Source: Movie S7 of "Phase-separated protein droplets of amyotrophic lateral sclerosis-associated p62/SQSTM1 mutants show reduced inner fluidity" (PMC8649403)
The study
P62 is an adaptor for selective autophagy and also binds KEAP1, a regulator of the NRF2 stress response. The authors compare wild-type p62 with missense mutants linked to ALS, frontotemporal degeneration or Paget's disease of bone, testing partner binding, NRF2 activation, turnover, and the form and behaviour of p62-positive structures in cells.

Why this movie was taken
It is one of ten time-lapse movies (S1-S10), one for wild-type p62 and one for each mutant. This one should be S349T, a mutation in the KEAP1-interacting region linked to Paget's disease of bone. According to the text, GFP-tagged p62 was expressed in p62-deficient Huh-1 cells (a human liver cancer line) by doxycycline treatment for 48 h. Single panel, greyscale: bright signal is GFP-p62 S349T. No other marker is described. A clock is printed at lower left (6 min in the first usable frame, 2 h 59 min in the last); the frame interval is not stated. Scale bar 10 µm.

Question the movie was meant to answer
How do the p62-positive structures formed by this mutant behave over time in living cells, in shape, position and relation to one another?

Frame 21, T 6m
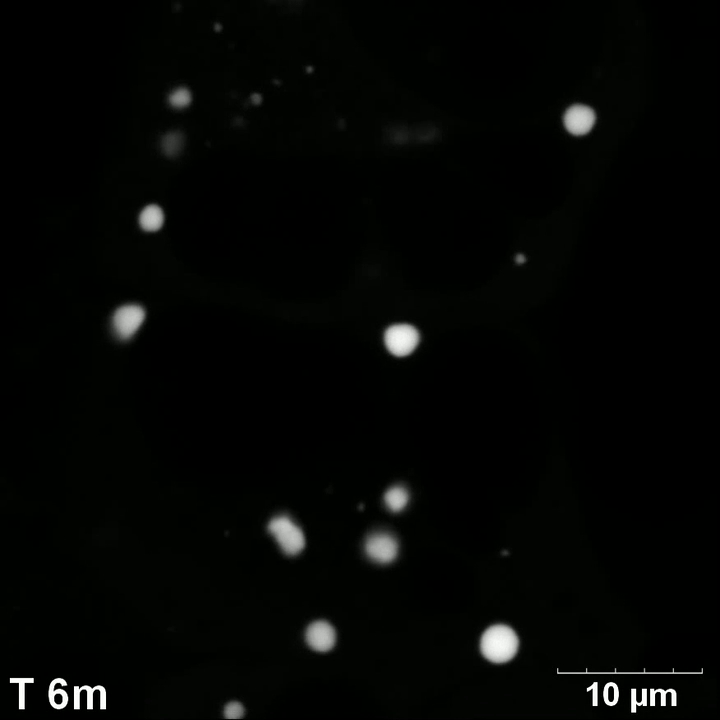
P62 is a scaffold that links cargo selection to stress signalling. From other work, its PB1 domain polymerises it, its UBA domain binds ubiquitin chains, and together these drive p62 to condense into bodies. Its LIR motif recruits LC3 on forming autophagosomes, and the adjacent KEAP1-interacting region captures KEAP1, freeing NRF2. S349 lies in that KEAP1-binding motif and is normally a phosphorylation site that strengthens KEAP1 binding; S349T is reported to impair KEAP1 interaction and NRF2 activation (PMC5062946), so it could alter what the bodies hold. Because these Huh-1 cells lack their own p62, the bodies form without wild-type protein. The movie asks whether they act like liquid, rounding up and fusing on contact, or like stiffer assemblies that stay put or merely stick.

After 48 h of induction, the mutant has clearly condensed: GFP-p62 is concentrated in roughly ten large bodies, the biggest about 2.5 µm across, plus scattered submicron puncta, over a very dim cytoplasm. That dim signal outlines two adjoining cells, one above the other, each with large p62-poor areas that are probably nuclei, so only bodies within the same cell can meet. S349T therefore does not prevent body formation. Most large bodies are nearly spherical, as surface tension would produce, although a single frame cannot prove fluidity. One body in the lower group is elongated and notched, probably two bodies touching or partly fused, and another at the left is teardrop-shaped. Whether these relax into spheres will be an informative test. Dimmer, soft-edged bodies probably lie outside the focal plane, so their brightness is not a measure of p62 content.

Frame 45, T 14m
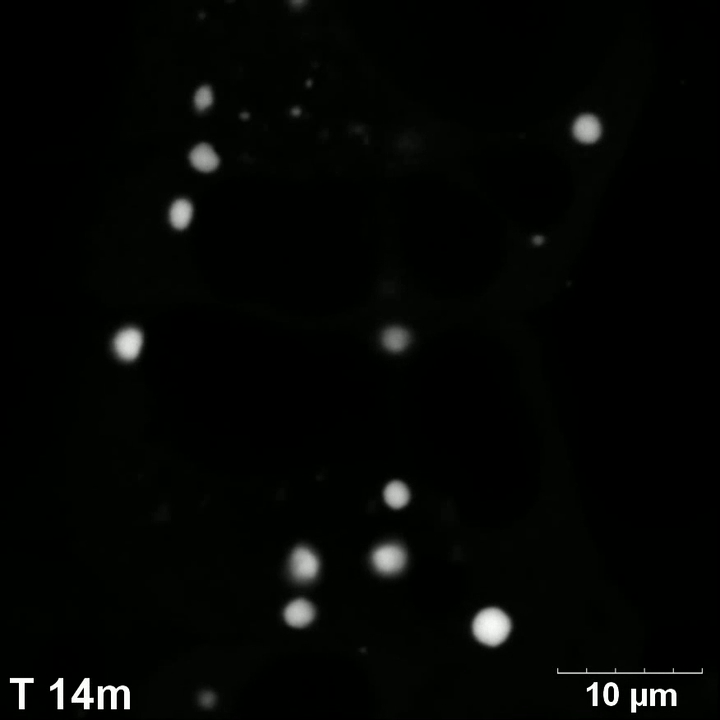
The S349T bodies are probably behaving like viscous liquid. The notched body in the lower group loses its waist within about four minutes and becomes a smooth ellipse, which favours two partly fused bodies completing their merger, with p62 filaments rearranging internally as surface tension pulls the mass toward a sphere. Taking minutes at this size implies a viscous, crosslinked material. As the body shortens to about 2.2 by 1.8 µm, though, a shallow dent opens on one side at 13–14 min and its edge blurs, so mixing looks incomplete and tilting may exaggerate the final rounding. The teardrop body at the left becomes more compact.

The bodies are also mobile. The lower neighbour has come from about 7 to 3.5 µm from the merged body, centre to centre, yet a gap remains, so they have not fused. The three upper-left bodies shift together by roughly 2 µm, probably carried by cytoplasmic or cell movement. Several bodies dim or brighten as they change focal depth, so this is not evidence of degradation or growth.

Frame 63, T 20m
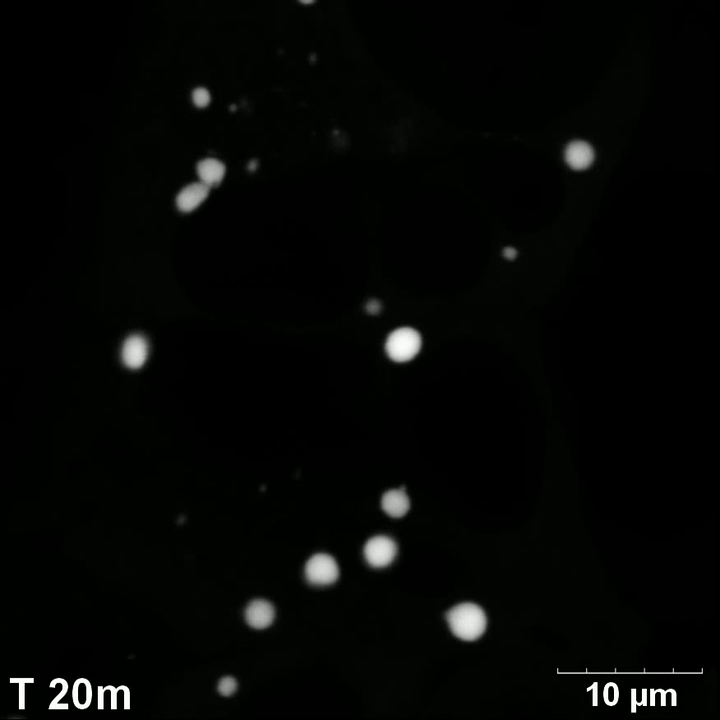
The S349T bodies are meeting and parting, and contact is being tested at the upper left. The lower two of the three bodies there close from about 4 to 2 µm, centre to centre, and touch within the last minute or so. The lower one is elongated toward its partner and a sharp waist remains, so this is docking or the very start of fusion. If the p62 network can still rearrange, the waist should fill within minutes; sticking would preserve it.

Proximity alone does not commit bodies to merging. The earlier merged body and its lower neighbour drift apart to about 5 µm, both nearly round, so they were probably never joined. The merged body opens a cleft at 15–16 min, and at about 17 min a dark patch roughly 0.8 µm across sits inside it, largely ringed by p62. The patch is gone within a minute and the body ends uniform and nearly round. Cytoplasm or an unlabelled vesicle caught at the junction could explain it, as could a merger seen end-on while the gap was still closing. A punctum reaches a lower-group body and remains as a bump, possibly beginning to be absorbed. The central body's sudden brightening fits refocusing, not growth.

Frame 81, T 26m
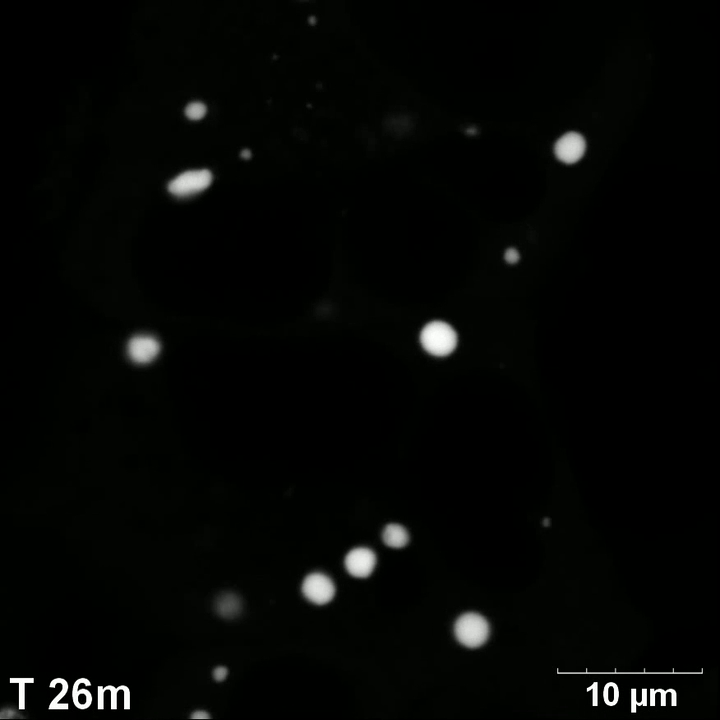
The S349T bodies appear able to fuse, because the upper-left pair now looks like one body. The pair makes a dumbbell at 21–22 min, and the waist fills within about two to four minutes of contact, leaving one smooth ellipse, roughly 3 by 1.5–1.8 µm. The p62 network therefore seems to rearrange across the contact, which argues against simple sticking. Full rounding is still to come, and with a single focal plane two joined bodies turning into depth could also hide their waist. The earlier bump on the lower-group body shrinks to a point and disappears. That body stretches, then becomes nearly round, consistent with absorbing the punctum, though detachment is possible.

Bodies are also being deformed without obvious fusion. The central one becomes oval as it shifts at 24–25 min and is nearly round again by 26 min, as a soft droplet would after passing stress, perhaps from cytoplasmic flow; tilting or movement during exposure could contribute.

Three lower bodies line up and draw closer, to about 3–3.5 µm between centres, but stay separate. This suggests that shared transport or confinement gathers them, with contact still required for merger. Their lower neighbour dims as it probably leaves focus.

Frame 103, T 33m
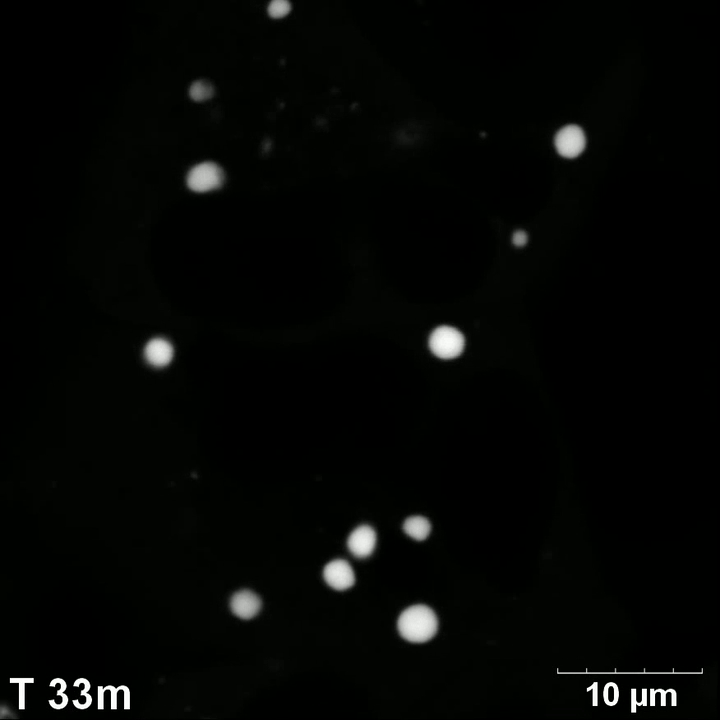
The apparently fused S349T body at the upper left continues to compact, as a viscous droplet would. It shortens from about 3 µm to 2.3–2.6 µm and widens to about 2 µm, most of the change coming by 30 min. p62 contacts could be rearranging while surface tension pulls the mass toward a sphere, although a joined pair turning into depth would also look shorter and wider.

The left body becomes two-lobed at 27–28 min, with one lobe brighter, then is compact and round by 31 min. It may be a pair previously stacked in depth that turned into view and fused, but stretching and recovery, or turning end-on again, could look similar.

Among the three lower bodies, the left two approach to about 2.8 µm between centres while the third drifts to nearly 4 µm. A thin gap persists between the close pair, so crowding still has not produced fusion. The large body below them moves almost 4 µm closer, showing continued transport. Its brightening, and the lower-left body's return, fit refocusing rather than p62 accumulation.

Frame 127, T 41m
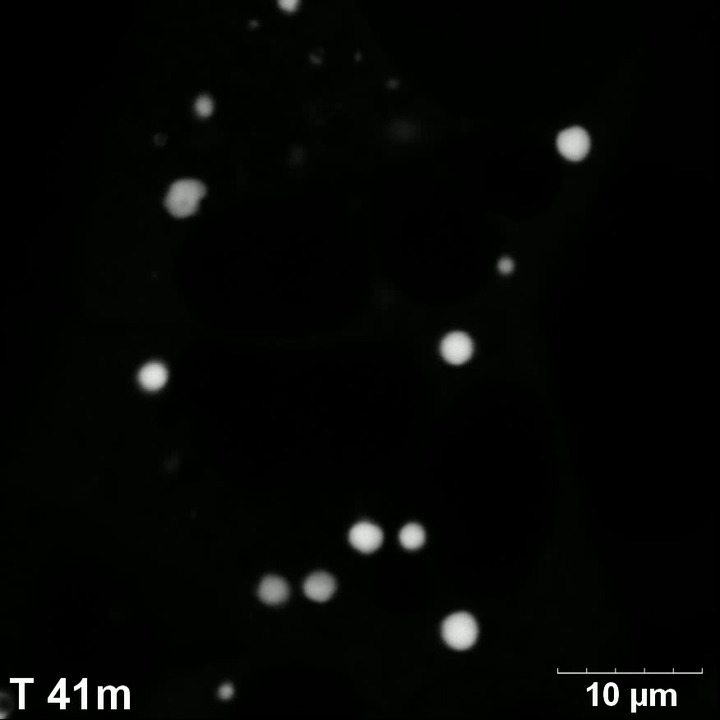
The S349T body that had looked fused at the upper left opens into two lobes at 36–37 min, then becomes more compact but keeps a notch and slightly uneven interior at 41 min. Two joined bodies may have been seen partly overlapped, with slow mixing at their interface. Renewed stretching or a newly arriving body is also possible, and its dimming suggests a change of depth.

The lower bodies exchange neighbours. The close pair stays about 2.8 µm apart, nearly touching around 37 min, then separates to about 4.7 µm. The departing body is briefly pear-shaped, tapering toward its former partner, and nearly round by 41 min. That fits a soft body deformed by cytoplasmic drag or transient adhesion and recovering, though no bridge is resolved. Two new pairs now sit about 3.2 µm apart, unmerged, so transport can undo encounters before fusion. The central body's dimming and recovery fits refocusing.

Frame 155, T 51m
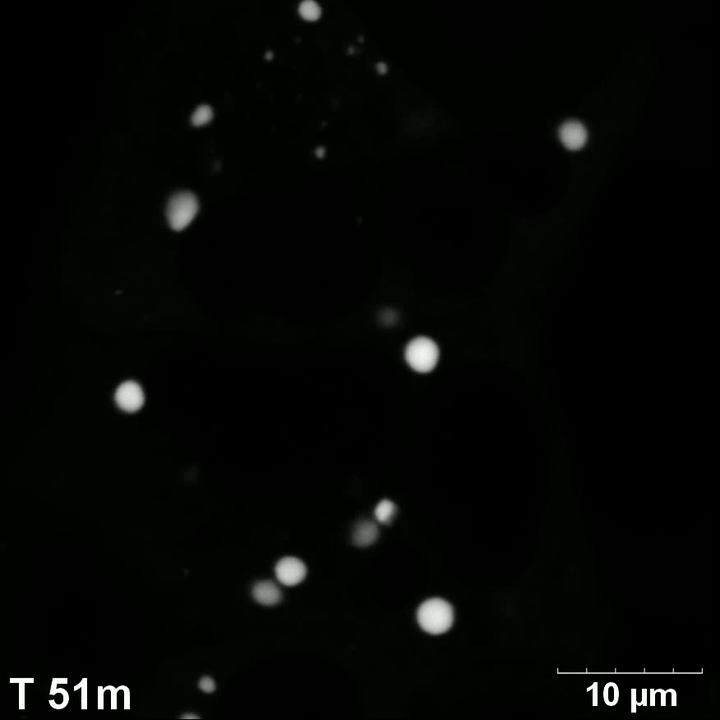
The S349T bodies now travel as pairs that stay together without merging. Both lower pairs close from about 3.2 to 2.5–3 µm between centres within a few minutes and hold there until 49 min. By 51 min they seem to touch, at about 2.1–2.2 µm, after pivoting the same way. The lower-left member of each also dims, probably by changing depth, so projection may exaggerate the contact. This shared turning suggests cytoplasmic flow or a common tether moves them together. Prolonged closeness without fusion could reflect a thin intervening layer or slow coalescence.

The larger body in the right pair becomes oval at 43–46 min and is nearly round again by 48 min, supporting deformability, though turning could contribute. The upper-left body loses its notch but ends as a smooth teardrop, about 2.9 by 2.3 µm. Its boundary may be healing or hidden by rotation; it still has not settled into a sphere, consistent with slow relaxation or continuing external stress.

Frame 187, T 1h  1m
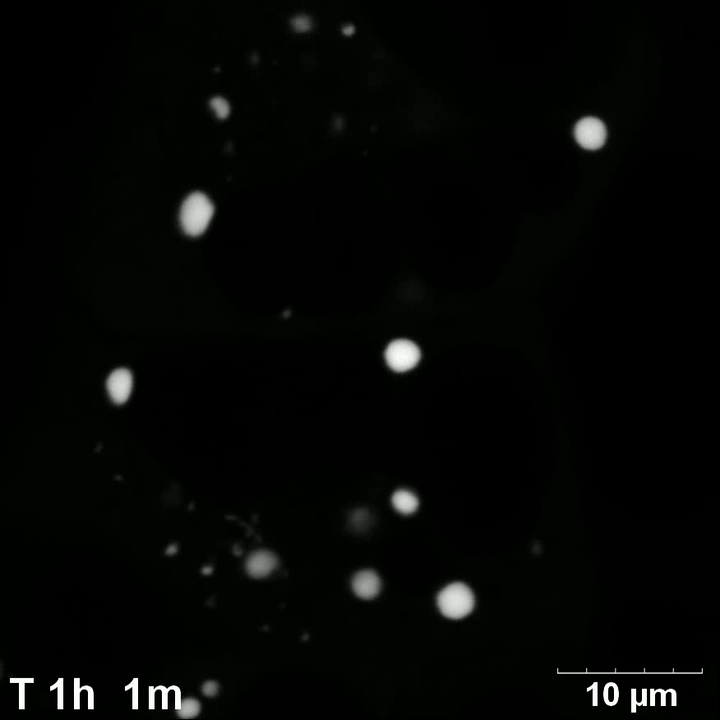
The S349T bodies again meet and part without merging, so most of the contact I inferred at 51 min was proximity or overlap in depth. The lower-left pair is already about 4.5 µm apart at 54 min and, after a brief approach, 7.4 µm by now, both members nearly round. The right pair separates to about 3.3 µm, its dim member probably out of focus. Its brighter member is notched at 52 min and lobed around 56 min before becoming oval, so it may be compound, although motion during exposure could distort it.

The upper-left body shows its cleft again near 56 min, then becomes a smooth ellipse, about 3.2 by 2.5 µm, consistent with an incompletely mixed junction turning in and out of view. The left body stretches from round to egg-shaped, suggesting sustained local stress or rotation.

By 1 h, small puncta surround the lower-left body, some now in a thin string. They probably moved into focus, perhaps along cytoskeleton or membrane; new condensation or shedding is possible, but no budding is seen.

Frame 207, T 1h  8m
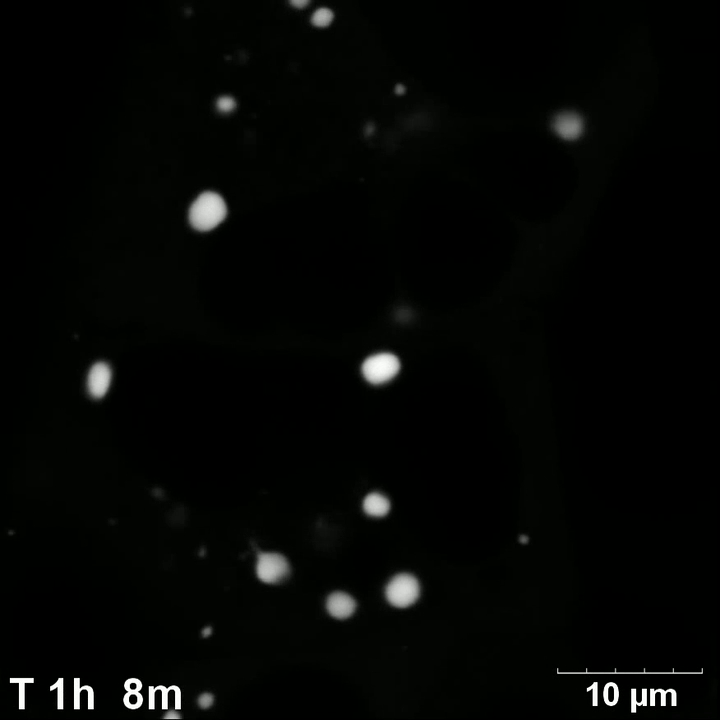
The lower-left S349T body appears to be engaging the thin string of puncta seen earlier. From 1h 4m its near edge tapers toward the string. The detached part then fades, and by 1h 7m–1h 8m a short tail joins the body, which is otherwise compact. A soft p62 droplet could be wetting a membrane or cytoskeletal strand and drawing puncta in, or being stretched by a tether as it moves. Fading by defocus means absorption is not proven, but a string that stays beside the body makes chance overlap less likely.

The upper-left body moves from pear-shaped to nearly round, about 2.9 by 2.5 µm, as slow relaxation would produce. The left body, however, stays elongated at roughly 2.7 by 1.7 µm, which suggests sustained stress or more resistant material. The central body alternates between oval and rounder, so deformation or turning recurs without fusion.

The two lowest bodies approach from 6.3 to 4.4 µm between centres, still separate.

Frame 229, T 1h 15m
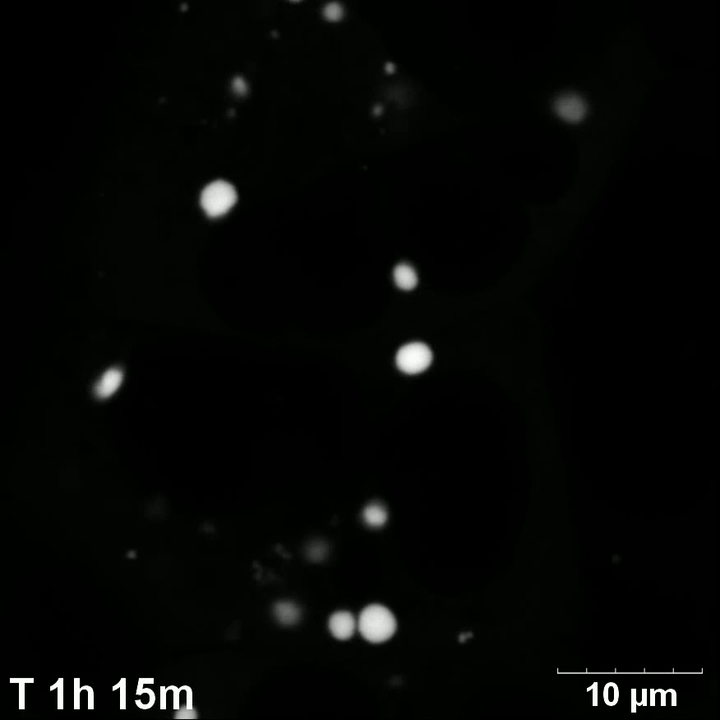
The lower-left S349T body parts from its string rather than taking it in, which weakens my wetting-and-absorption idea. The tail opens into branched puncta by 1h 10m and a faint, looped strand about 2 µm long by 1h 12m. The strand then separates, leaving fragments roughly 3 µm from the dimming, probably defocused body. GFP-p62 may be decorating a membrane, perhaps an autophagic or endolysosomal one, that held the body briefly; a chain of small condensates is also possible. Without an LC3 or membrane marker, these cannot be told apart.

The two lowest bodies close from 4.4 to about 2.4 µm between centres by 1h 12m and hold there for three minutes. Both stay round and a thin dark gap persists, so near-contact again does not cause fusion; a thin intervening layer could keep them apart.

The left body pivots but stays elongated, suggesting intrinsic resistance to rounding or a tether that turns with it. The upper-left body stretches, then becomes nearly round, as a softer body would.

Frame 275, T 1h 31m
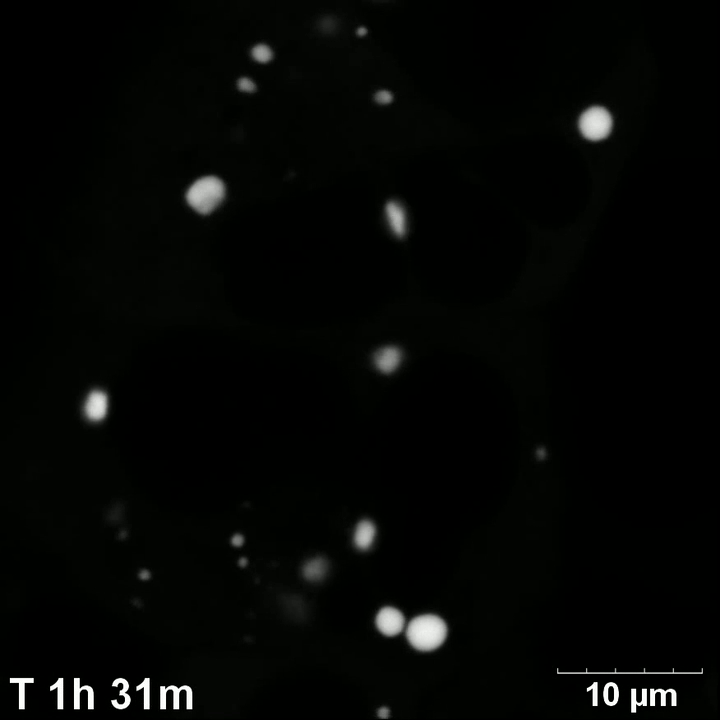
The two lowest S349T bodies travel as a lasting pair, yet still do not fuse. They stay 2.4–2.9 µm apart, roughly the sum of their radii, while moving about 3.4 µm and pivoting around each other. Both remain nearly round with a dark cleft between them. This is far longer than the upper-left pair's apparent merger took, so a tether, weak adhesion or shared flow probably holds them together while something, perhaps a thin membrane or surface layer, blocks coalescence.

The two central bodies come to about 3.7 µm apart, then separate to 9.7 µm, but this is not a failed fusion: the upper one lies in the upper cell and the lower one in its neighbour, with the cell border, marked by a step in dim cytoplasmic GFP-p62, running between them. The upper one stretches to about 2.7 by 1.4 µm as it is carried into a narrow passage between two p62-poor areas, probably nuclei or nuclear lobes of its own cell, so squeezing probably deforms it.

The left body looks nearly round at 1h 18m and stretched again by 1h 23m, so turning or reversible strain now explains it better than stiffness. The upper-left body becomes angular with an uneven interior. The string gives way to separate puncta, but absorption is not seen.

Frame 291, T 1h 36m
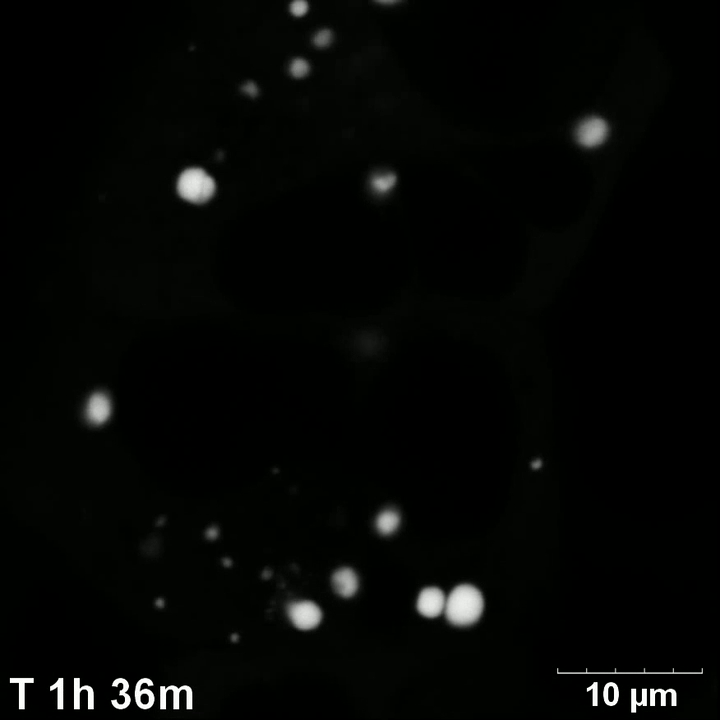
The upper-left S349T body again shows an internal boundary. From 1h 34m a dark line sharpens and notches the edge, and at about 1h 35m it is an elongated dark slit inside the body with p62 signal continuing past its lower end. By 1h 36m a round body carries a smaller crescent-like lobe across a faint, thin line. If these are the original partners, about 75 minutes of contact has joined them in places without erasing the boundary. A persistent surface layer or very slow p62 rearrangement could preserve it; a trapped, unlabelled vesicle or a newer arrival is also possible.

The lowest pair opens to about 3.4 µm between centres at 1h 33m, then closes to 2.3 µm, still with a dark cleft. Separation and return suggest a loose tether or shared confinement rather than firm adhesion.

The upper cell's central body leaves the narrow passage between the presumed nuclei and becomes compact by 1h 33m, as a soft body released from squeezing would, but then shows a notch, so it may also be compound. The lower-left body probably refocuses, tapering again toward nearby puncta.

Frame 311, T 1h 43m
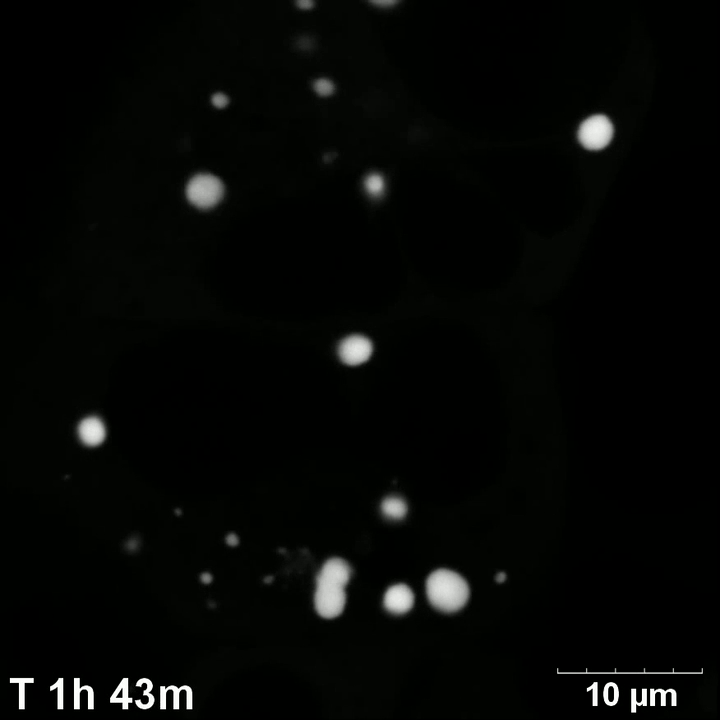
The lower-left S349T body has come into broad contact with its neighbour, the best candidate yet for fusion in progress. From 1h 38m it draws into a teardrop whose tip points toward the cluster of faint puncta and then the partner, as a soft p62 condensate pulled by a tether or sheared by cytoplasmic flow might. The tip reaches the partner by 1h 42m. A minute later the centres have closed from 3.6 to about 1.8 µm, leaving a dumbbell about 4.2 µm long with a shallow waist and no dark cleft. Overlap in depth could mimic this, so rounding or renewed separation will be the test.

The lowest pair instead parts to about 3.4 µm. Its smaller member stretches while close to its partner and is round again once apart, suggesting reversible strain without merger.

The upper-left body loses its lobe and cleft and looks nearly round. Given its history, it may simply have turned or left focus, so completed mixing is unproven.

